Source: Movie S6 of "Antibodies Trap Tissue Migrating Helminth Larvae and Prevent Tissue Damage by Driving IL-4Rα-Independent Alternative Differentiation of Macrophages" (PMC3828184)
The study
The authors use the natural mouse intestinal nematode Heligmosomoides polygyrus bakeri to study how antibodies and macrophages act on its larvae, in infected mice and in culture. One enzyme they examine is macrophage Arginase-1, which breaks L-arginine down into urea and L-ornithine; polyamines are made further along this pathway.

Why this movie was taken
It tests products of this pathway directly on larvae. Larvae were kept for 24 h in macrophage culture medium with L-ornithine or a polyamine (putrescine, spermidine or spermine), each at 100 µM, then put on glass slides and filmed at once (Olympus AX70, 10x objective, transmitted light, no fluorescent marker). The larval stage is not given for this movie; the culture methods use infective L3. Clips of different treatments appear to follow one another, with printed labels such as "spermine (100 µM)"; the first frame is unlabelled, so its condition is unsure. The methods give 20 frames at 3 s intervals (60 s) per series; playback was edited in iMovie and frames repeat. No scale bar or clock is seen in the two frames checked.

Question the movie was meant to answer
Does exposure to L-ornithine or polyamines affect how the larvae move, and does this differ between compounds?

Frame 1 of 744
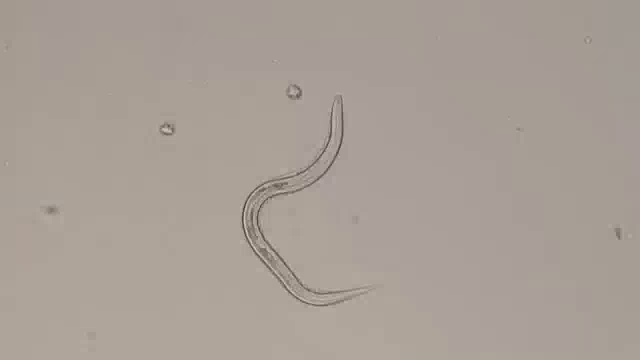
A single *H. polygyrus* larva lies alone on the slide, without macrophages attached to it, so any change in movement should reflect the compounds it was soaked in rather than cells gripping it. Nematodes move by pushing longitudinal body-wall muscle against a pressurised body cavity held in by a tough, flexible cuticle. In better-studied nematodes such as *C. elegans*, acetylcholine-releasing motor neurons contract muscle on one side while GABA-releasing neurons relax the other, sending bends along the body.

Here the larva holds opposing bends, with a blunter end that is probably the head and a finely drawn-out tail. Its outline is smooth and its width even, so the cuticle and internal pressure look intact; the granular material along the mid-body is probably intestine with its stored reserves.

The experiment asks whether L-ornithine or the polyamines, products downstream of macrophage Arginase-1, can themselves impair this neuromuscular system. Polyamines are known to block several cation channels, including some glutamate and acetylcholine receptors, so a direct effect is plausible, though slower metabolic harm could also reduce movement. The curved posture fits an active larva but could equally be a held pose, and this clip's treatment is unlabelled, so motility cannot be judged yet.

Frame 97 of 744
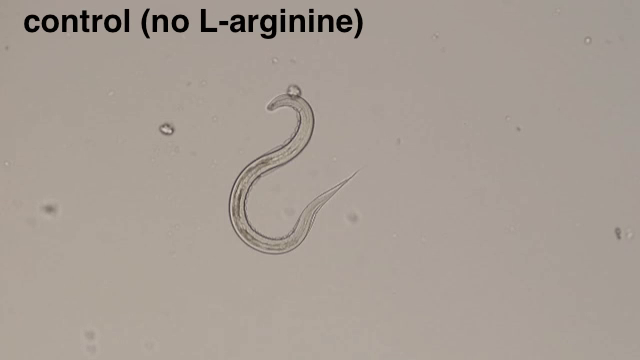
The untreated larva has a working neuromuscular system: it keeps bending both ways along its whole length. Starting from an open curve, it coils until its front end crosses its own body, uncoils, reverses its orientation, then ends in a deep S with the head hooked over. Alternating bends like these need body-wall muscle contracting on one side while the other lengthens, so 24 h in culture did not paralyse it. The larva stays in much the same area, probably because thrashing in fluid gives little traction. Roughly 40% of its silhouette changes between successive images, taken 3 s apart, so whole bends may fall between them and its bending frequency cannot be read.

The inner side of each bend shows fine puckers, so the outline is not uniformly smooth as I noted earlier. This could be cuticle folding under compression, or a loose retained L2 sheath, which infective L3 of this species carry until it is shed on passage through the stomach (PMC5644720).

The opening frame shows the same larva and surroundings, so it belongs to this control, labelled "no L-arginine". The control sets the baseline for judging L-ornithine and the polyamines.

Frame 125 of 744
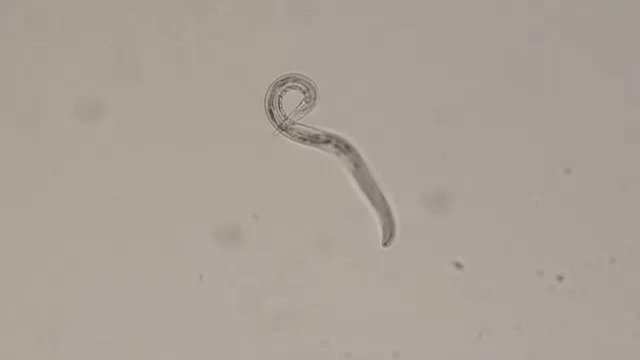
The control larva keeps bending vigorously to the end of its clip, so its nerves and body-wall muscle still work after 24 h in culture. Its deep S relaxes into a shallow wave, the head then hooks to the opposite side, and the hind body swings into a U. Parts of the body leave the focal plane and the head end turns toward the viewer, so the larva also lifts or rolls.

The fine puckers sit along the inside of each new bend, and the outer side stays smooth. They are therefore reversible compression folds rather than fixed damage, though this does not separate the cuticle from a retained sheath.

The current frame shows a different larva in new surroundings, presumably the first treated one, though still unlabelled. Its posterior is coiled so tightly that the tail crosses its body, while the front is nearly straight. Active coiling or sustained contraction could produce this pose, so one view cannot show whether it is impaired.

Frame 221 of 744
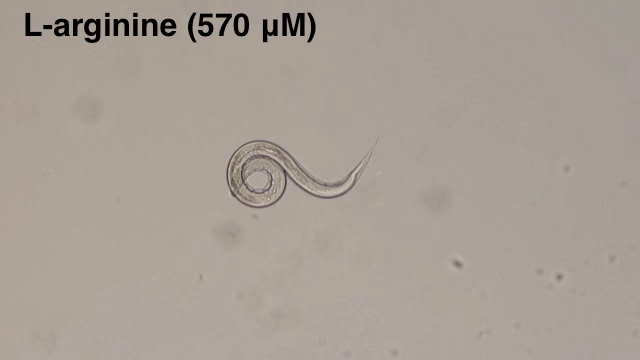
The larva kept in L-arginine has a fully working motor system, bending in both directions and coiling at either end. Its coiled tail opens into a deep S, the body loops across itself, then it stretches into waves of changing depth. It finishes with the head end rolled into a tight spiral and the tail free. The coil I flagged earlier was therefore active and reversible, not sustained contraction.

L-arginine is Arginase-1's substrate, so this clip is better read as a second comparison condition than as a test of the pathway's products. With no macrophages present to convert it, 570 µM L-arginine does not visibly disable this larva: about 40% of its silhouette changes between images 3 s apart, as in the control. One animal sampled this sparsely still cannot reveal a modest slowing.

Puckers again follow the inside of each bend. A pale, clear filament seems to extend beyond the denser tail tissue, which modestly favours a loose retained sheath, though a naturally thin tail could look similar.

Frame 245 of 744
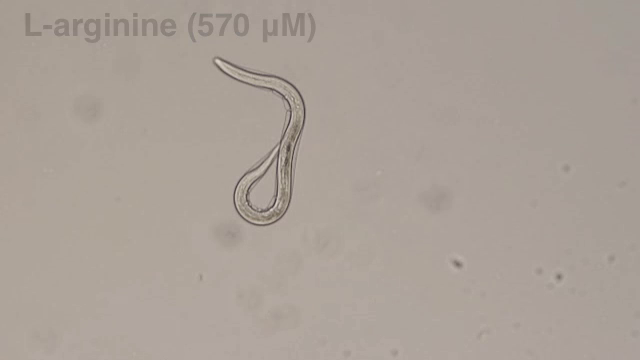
The L-arginine larva appears to send a bend backwards along its body, so its motor circuit is probably coordinating muscle from head to tail and not just producing local twitches. The head frees itself from the spiral and extends ahead, while the loop stays in nearly the same place on the slide and comes to involve more posterior body. The larva is therefore probably partly threading itself forward through its own curve. In *C. elegans*, tailward waves like this drive forward crawling, through motor neurons that excite one side and inhibit the other, aided by stretch feedback. *C. elegans* also completes a crawling cycle in about 2 s (PMC7986531), so if this larva bends as fast, images 3 s apart could miss bends in between. The loop then relaxes into a hairpin, and a fresh bend forms behind the head. The unchanged pose between these steps is frame repetition, not a pause.

At that new bend, a thin, clear membrane stands away from the denser body. This strengthens the case for a loose retained sheath, whose wrinkling may explain many of the puckers. As the clip ends, L-arginine still shows no obvious paralysing effect.

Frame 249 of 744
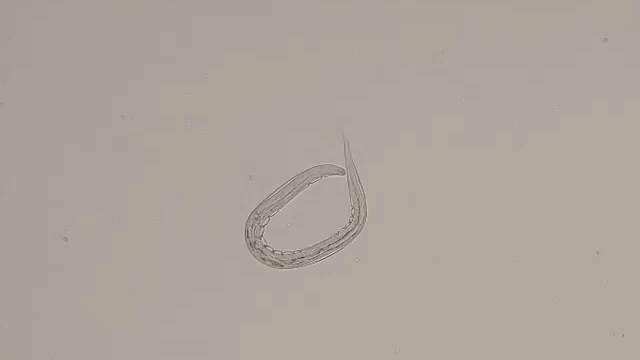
The L-arginine larva makes no further movement before its clip ends, so that reading stands. The current frame shows a different larva on a new slide, presumably the first given a product of the Arginase-1 pathway, though its treatment is not yet labelled.

This larva is bent the same way along most of its length into an open ring, with its blunt head reaching the base of the tapered tail. Sustained shortening of muscle on the inner side, one moment of an active coil, or a slack body resting in a curve could all give this pose. The identical view in the first two frames may be frame repetition, so it is not evidence of paralysis.

Along the inner side, a thin membrane lifts away in a row of small, regular blisters, while the outer side stays smooth. A loose outer layer buckling under compression would do this, which further favours a retained sheath. The paler body probably reflects different lighting or focus, not tissue loss.

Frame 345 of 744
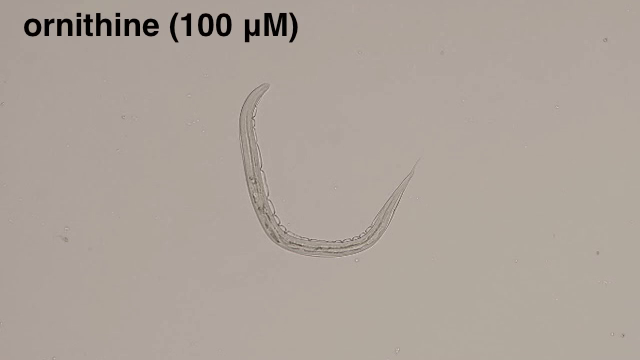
The larva kept in L-ornithine is alive and can move, but it moves more gently and within a narrower range than the two comparison larvae. Its ring opens gradually into a broad U while the head hooks inward, lifts, hooks more tightly and straightens again. This rules out the complete paralysis or fixed contraction I left open earlier.

The head's repeated flexing needs working nerves and muscle. The slower opening of the trunk is less telling: muscle on the outer side may be pulling, or inner muscle may be relaxing while the pressurised cuticle springs back. The body stays curved the same way, and no head bend is seen travelling tailward, whereas the control coiled, uncoiled and reversed over an equal time. Only about 8% of this larva's silhouette changes between images 3 s apart, against about 40% in each comparison larva. That suggests weaker drive or coordination, though one animal, unseen before treatment, cannot establish an ornithine effect.

As the front straightens, its inner-side blisters become longer and flatter, as expected of a loose sheath being drawn out.

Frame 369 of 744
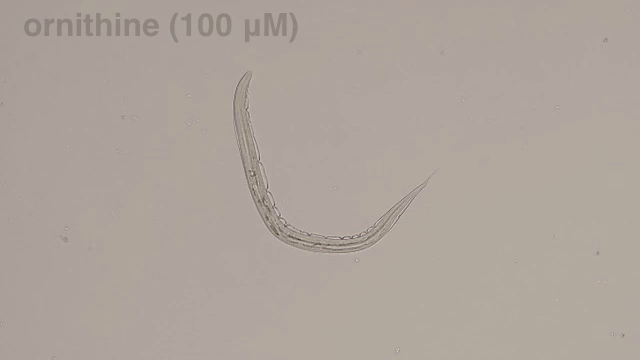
The L-ornithine larva is still driving its head, but the bend again fails to spread along the body. The front straightens, hooks back partway, then straightens again, always toward the same side and never crossing to the opposite one. Meanwhile the hind body swings outward only a little, so the U keeps opening slowly. The unchanged pose between head movements is probably frame repetition.

This split between head and trunk supports reduced or poorly coordinated drive to the trunk over failure of all muscle. In *C. elegans*, head muscles are controlled largely from the nerve ring and trunk muscles by the ventral cord, so the trunk circuit may be less active here; simple quiescence would look similar. The slow opening could still be passive recoil.

The inner-side blisters keep nearly the same pattern around the trunk, as expected where curvature barely changes. As its label fades, this larva has stayed alive but far less mobile than either comparison animal; one larva cannot establish the cause.

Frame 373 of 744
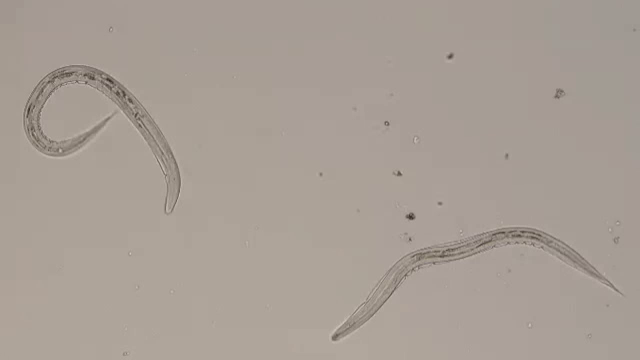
The L-ornithine larva moves no further before its clip ends, so my reading of it stands: alive, with a flexing head and a little-used trunk. Two new larvae now share a slide, presumably after a polyamine, but no label shows yet.

Having two larvae helps, because a difference between animals given the same treatment can be told apart from an effect of the compound. One larva curves toward the same side from head to tail, its hind body looped until the tail tip reaches the mid-body. The other lies in a shallow wave of opposing bends, a pattern that usually needs muscle tone to differ along the body. Either could be moving or simply holding its pose, and the unchanged opening view may be frame repetition, so motility cannot be judged yet.

In the wavy larva, the clear membrane lifts on opposite sides where the bends oppose each other. This fits a loose sheath buckling on whichever side is compressed, and argues against damage confined to one side.

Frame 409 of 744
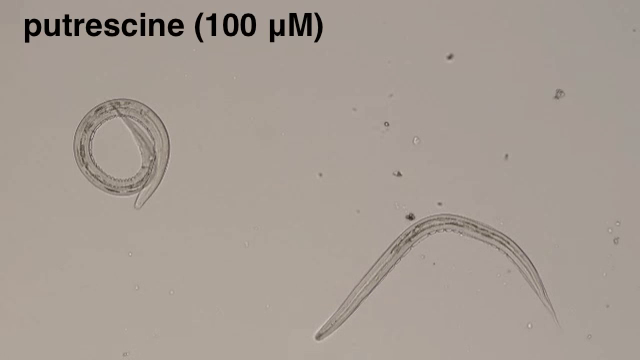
Both putrescine-treated larvae can use their trunk as well as their head, so this polyamine has not paralysed them, and neither pose I left open earlier was fixed. In the looped larva, a bend forms just behind the head and then involves more of the body behind it. The larva rounds up gradually, hardly changes for a moment, then pulls into a tight ring with its front and hind body crossing. That probably reflects active shortening of inner-side muscle, spread along the body by the motor circuit, which I could not see in the L-ornithine larva.

The second larva moves more modestly: its shallow opposing bends merge into one arch, which deepens while the head briefly hooks, then partly reopens. Opening could be outer muscle pulling or elastic recoil.

Both end curved mainly one way, without the full reversals of the control. This could mean weakened alternation, but the stretch is short, and the two differ from each other under the same treatment.

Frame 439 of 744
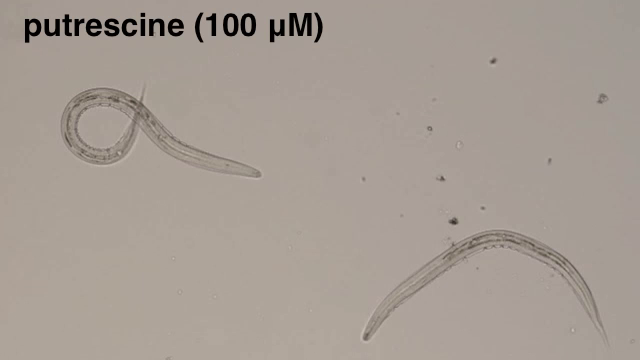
The more active putrescine larva can still alternate its muscles from side to side, which weakens my earlier suggestion that this compound dulls alternation. Its front swings out of the ring, a bend to the opposite side forms behind the head, and then the head hooks back toward the original side, giving a three-bend S before the front straightens again. Tailward spread is less certain: the ring narrows to the hind body as the front unrolls, but the last head hook disappears without visibly passing back. As the head reaches forward, the loop shifts the other way on the slide, so much of the effort is probably lost as slip in the fluid.

The second larva only flexes its head slightly while its trunk keeps nearly the same arch, much like the L-ornithine animal. Two larvae given the same treatment thus differ widely, so individual state, such as quiescence, could explain low activity as well as a compound could.

Puckers appear on the inner side of the new counter-bend, again fitting compression.

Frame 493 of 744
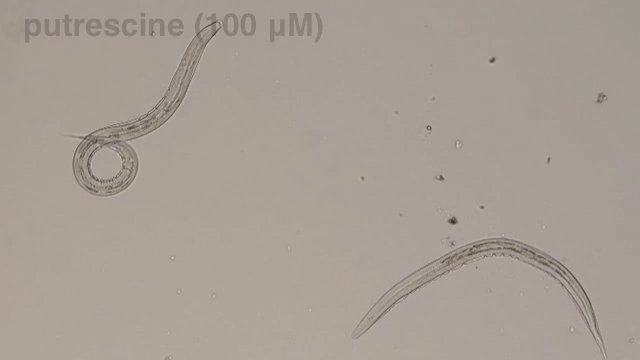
The more active putrescine larva now gives better evidence that its motor circuit passes bends from head to tail, the point I left uncertain. It first adds a counter-bend, then sweeps its front back so the body opens into a broad C, and re-forms a loop behind. A new counter-bend then appears just behind the head and next occupies the mid-body, while the loop tightens and becomes confined to the hind body. Body-wall muscle is therefore probably being recruited in sequence along the trunk, on alternating sides, as in *C. elegans* forward movement. Images 3 s apart could miss bends in between, so wave speed cannot be judged.

The second larva barely shifts its front and keeps its arch, so the contrast between these two animals persists as their label fades. Putrescine at 100 µM clearly allows vigorous, coordinated movement in one larva; the other's inactivity could be quiescence, poorer condition or uneven sensitivity to the compound.

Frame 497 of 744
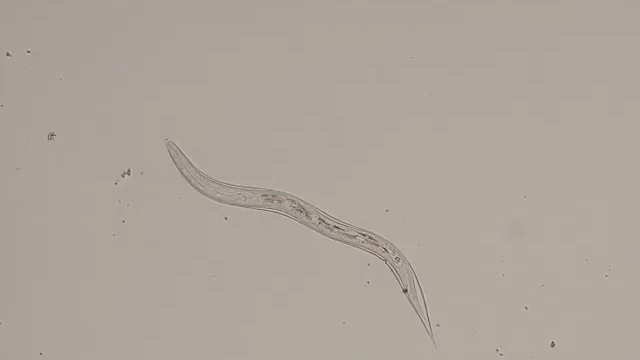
Neither putrescine larva moves further before their clip ends, so the contrast stands: one vigorous, coordinated animal and one nearly still. The current frame shows a single new larva, presumably the next polyamine treatment, though still unlabelled.

This larva lies in a shallow wave of opposing bends, with its front and hind body curved. That pose could be a moment of active undulation, residual muscle tone or a slack body held near its resting shape. The unchanged opening view may be frame repetition, so paralysis cannot be inferred.

Around the hind body, a clear space separates the denser tissue from an outer membrane that continues to the tail tip, more widely than in most earlier animals. A loose retained sheath explains this simply, but shrinkage of the tissue inside would look similar. Dark granules, probably intestinal reserves, sit in broken patches along the mid-body. Uneven use of reserves or early gut damage could produce this, as could natural variation or focus.

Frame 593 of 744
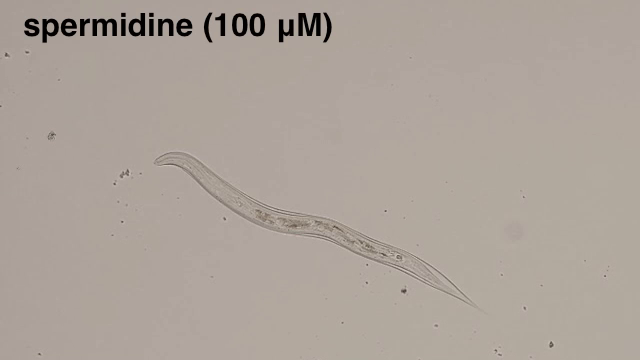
The spermidine larva can drive its muscles on alternating sides, so its shallow wave was active rather than the slack pose I left open. Its head flexes strongly toward one side, straightens and hooks again, and crosses to the opposite side several times, twice returning to the first side before crossing once more. The L-ornithine larva's head did not cross at all.

The trunk takes part too, but gently. Its shallow, opposing bends keep their order and step closer to the head from one image to the next, by about 5% of body length, so a given stretch of trunk repeats its bend roughly every 15–20 s. In *C. elegans*, headward waves drive backing. But images are 3 s apart, and tailward waves repeating about every 3.6 s would look just the same, so their true direction is unresolved and the larva may bend faster than it seems. It never coils or loops, and its mid-body does not travel. Only about 14% of its silhouette changes between images, against about 40% in the control. This could reflect weaker muscle drive, but also a calmer individual, as the unequal putrescine pair warned.

The granule patches keep their arrangement as the body flexes, giving no sign of progressing gut damage. The clear space around the tail persists when it straightens, fitting a loose sheath, though tissue shrinkage remains possible.

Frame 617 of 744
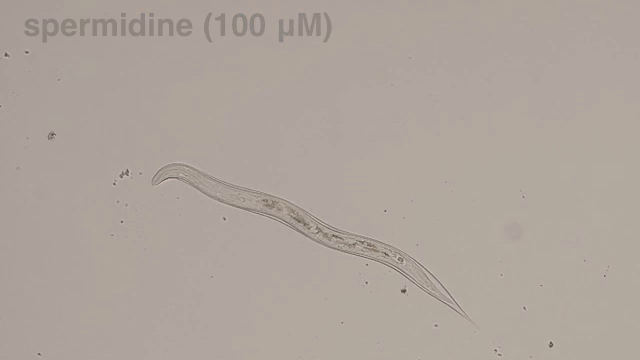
The spermidine larva is still making low-amplitude bends along its whole body, which supports gentle but real trunk drive. The head, still turned to the side it had just crossed to, first straightens a little. The mid-body bend then flattens as a bend in front of the tail deepens, carrying the tail tip a short way sideways. After an unchanged stretch that is frame repetition, the head hooks more strongly toward the same side and the front of the trunk shifts with it.

Several shallow, opposing bends coexist, so muscle is probably being shortened on alternating sides along the trunk, unlike the one-way curve of the L-ornithine larva. The bends again sit slightly closer to the head in each new image. This continues the headward stepping seen before, and could still be faster tailward waves caught too rarely.

The larva gains no ground, as expected of shallow waves slipping in fluid. As its label fades, spermidine has plainly not paralysed it, though its low vigour could reflect the compound or just a quieter animal.

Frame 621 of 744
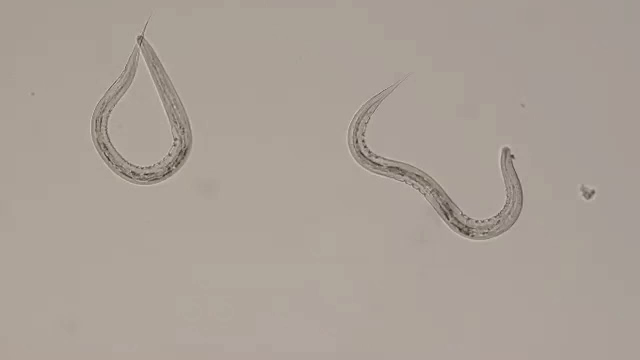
The spermidine larva moves no further before its clip ends, so it remains a gently active animal. Two new larvae now share a slide, presumably given spermine, the last polyamine named, though no label shows yet. Spermine carries more positive charge than putrescine or spermidine and in other systems is often the strongest channel blocker of the three, so a direct effect on nerve or muscle is plausible, if enough crosses the cuticle.

One larva curves one way into a closed loop, its head meeting the base of its tail. The other holds deep opposing bends, so its muscle is probably shortened on alternating sides. Both poses could be active or held, and the unchanged opening view may be frame repetition.

In the S-shaped larva, the puckers switch sides with each bend, again fitting a compressed outer layer. Both larvae's gut granules look more continuous than the spermidine animal's, though focus and lighting differ.

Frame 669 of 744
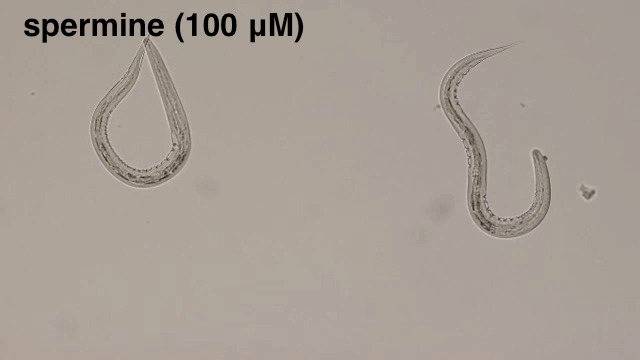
The S-shaped spermine larva is alive and drives its front repeatedly, so its pose was not fixed paralysis. The front straightens, hooks, straightens again and re-hooks toward the same side, while the two opposing trunk bends at first hold nearly still. Then the trunk joins in: the front bend closes into a deep U, the hind body swings toward the head's side, and the mid-body turns more upright. Muscle on the inner side of that U is probably shortening, with the stiff, pressurised hind body carried round partly passively. The late head hook merges into the existing bend, so this is not clear evidence of a wave travelling tailward.

The looped larva barely shifts and keeps its ring, suggesting quiescence, sustained inner-side tone or lost drive. As with putrescine, two animals sharing one treatment differ sharply, so spermine does not uniformly immobilise larvae, and the still one cannot be blamed on it alone.

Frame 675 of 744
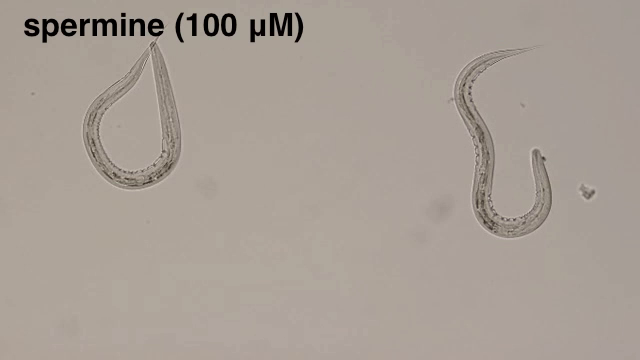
The active spermine larva continues the same slow closing of its body rather than starting a new stroke. Its hind body and mid-body swing a little further toward the head's side and narrow the U, while the head stays almost in place. Muscle on the inner side of the U is probably still shortening, carrying the pressurised rear along. A particle stuck to the outer side of the rear bend moves with the body and stays close to that bend, so the bend is mostly being carried rather than travelling along the larva. There is still no clear tailward wave.

The looped larva tilts slightly and its tail-side flank bows outward, but its head and tail tip stay crossed and no new bend forms. Because free specks on the slide stay put, the larva itself has moved. Weak muscle activity could do this, as could passive swinging in the fluid, so it remains nearly inactive but cannot be called paralysed.

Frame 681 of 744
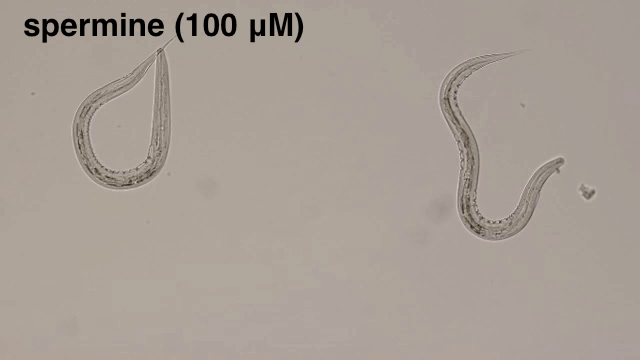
The active spermine larva now drives its head across to the opposite side, something the L-ornithine larva's head was not seen to do. Its front swings out of the U and a shallow counter-bend forms behind the head, so muscle on the formerly outer side is probably shortening while the other side relaxes. A particle still stuck beside the head now lies inside the new curve. The head's side-to-side circuit therefore still works after 24 h in spermine.

The front of the U straightens and loses its inner-side puckers, while the deeper bend stays beside the same granular stretch of gut. The bend is being unrolled from its head end, and does not clearly travel tailward.

The looped larva keeps its ring, though its tail tip slides farther past its head, perhaps from slight muscle shortening. Both larvae shift the same way while free specks stay put, so local fluid flow could account for some of the displacement.

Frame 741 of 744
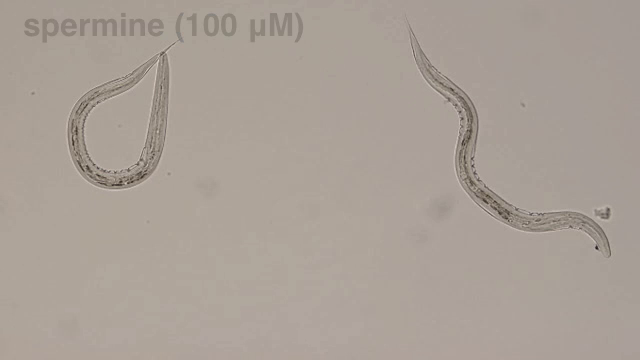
The active spermine larva now gives the clearest sign that its motor circuit passes bends from head to tail, which I could not see before. The deep bend that sat beside a dense patch of gut granules moves behind that patch as the counter-bend enlarges in front, and the curve near the tail straightens, so the body opens into a multi-bend wave. Its body-wall muscle is probably being recruited in sequence on alternating sides. The head then crosses back, largely flattening the counter-bend, before hooking again and starting another. Not every bend therefore passes along, and the mid-body gains little ground, as if slipping in fluid.

The looped larva keeps its ring with only a slight shift, so its inactivity remains unexplained.

As the label fades, spermine, like putrescine, permits coordinated alternation in one larva while its companion stays nearly still. With one or two animals per condition, none of the compounds can be ranked by effect.

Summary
*H. polygyrus* larvae move by shortening body-wall muscle on alternating sides against a pressurised body cavity. In *C. elegans*, motor neurons pass these bends from head to tail during forward movement. Each clip holds 20 images, shown evenly, so at the stated 3 s interval each covers about 57 s. Bends faster than this sampling are missed.

The control without L-arginine (frames 1–124) coiled, uncoiled and reversed. The L-arginine larva (125–248) coiled at both ends and seemed to pass a bend tailward. The L-ornithine larva (249–372) repeatedly flexed its head toward one side while its trunk slowly opened from a ring to a U. One putrescine larva (373–496) looped and alternated bends, whereas its companion first deepened its arch, then nearly stopped. The spermidine larva (497–620) swung its head from side to side and made shallow, opposing bends that stepped headward from image to image; faster tailward waves, sparsely sampled, could look the same. One spermine larva (621–744) closed into a U, then opened into a multi-bend wave moving tailward; its companion kept its ring with only slight shifts.

No compound visibly abolished movement in every larva, and no body visibly broke down.

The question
Partly. Five of the six larvae given L-ornithine or polyamines were less active than the two comparison larvae (frames 1–248), which fits impaired motility. Between images, about 40% of each comparison larva's silhouette changed, against 8% with L-ornithine (249–369) and 14% with spermidine (497–617). The paired larvae differed widely: about 36% and 7% with putrescine (373–493), and 23% and 3% with spermine (621–741). Reduced vigour is therefore suggested, while complete paralysis is not.

Differences between compounds cannot be established: each condition shows one or two larvae, their movement before treatment is unseen, and the larvae shown may have been selected. Quiescence could also explain the still animals.

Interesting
1. Regular blisters form on the compressed side of bends and change with posture (249, 439, 741). A loose retained L2 sheath, as infective L3 carry (PMC5644720), probably buckles there; I am moderately confident. Electron microscopy, or filming chemically exsheathed larvae, would test this, and would show whether the sheath limits compound entry.

2. The L-ornithine larva flexed its head while its trunk hardly took part (249–369). Drive to the trunk may be selectively reduced, but confidence is low with one animal. Curvature tracking of many larvae at several images per second, with touch stimulation and washout, could separate quiescence from reversible or lasting impairment, and would also settle the spermidine larva's wave direction.

3. The spermidine larva has broken patches of gut granules and a wide clear space around its tail (617), unlike the more continuous granules in the spermine pair (741). Uneven use of reserves or tissue shrinkage is possible, but natural variation or focus could explain it; confidence is low. Lipid staining and body-width measurements before and after treatment, with blinded scoring, would test this.

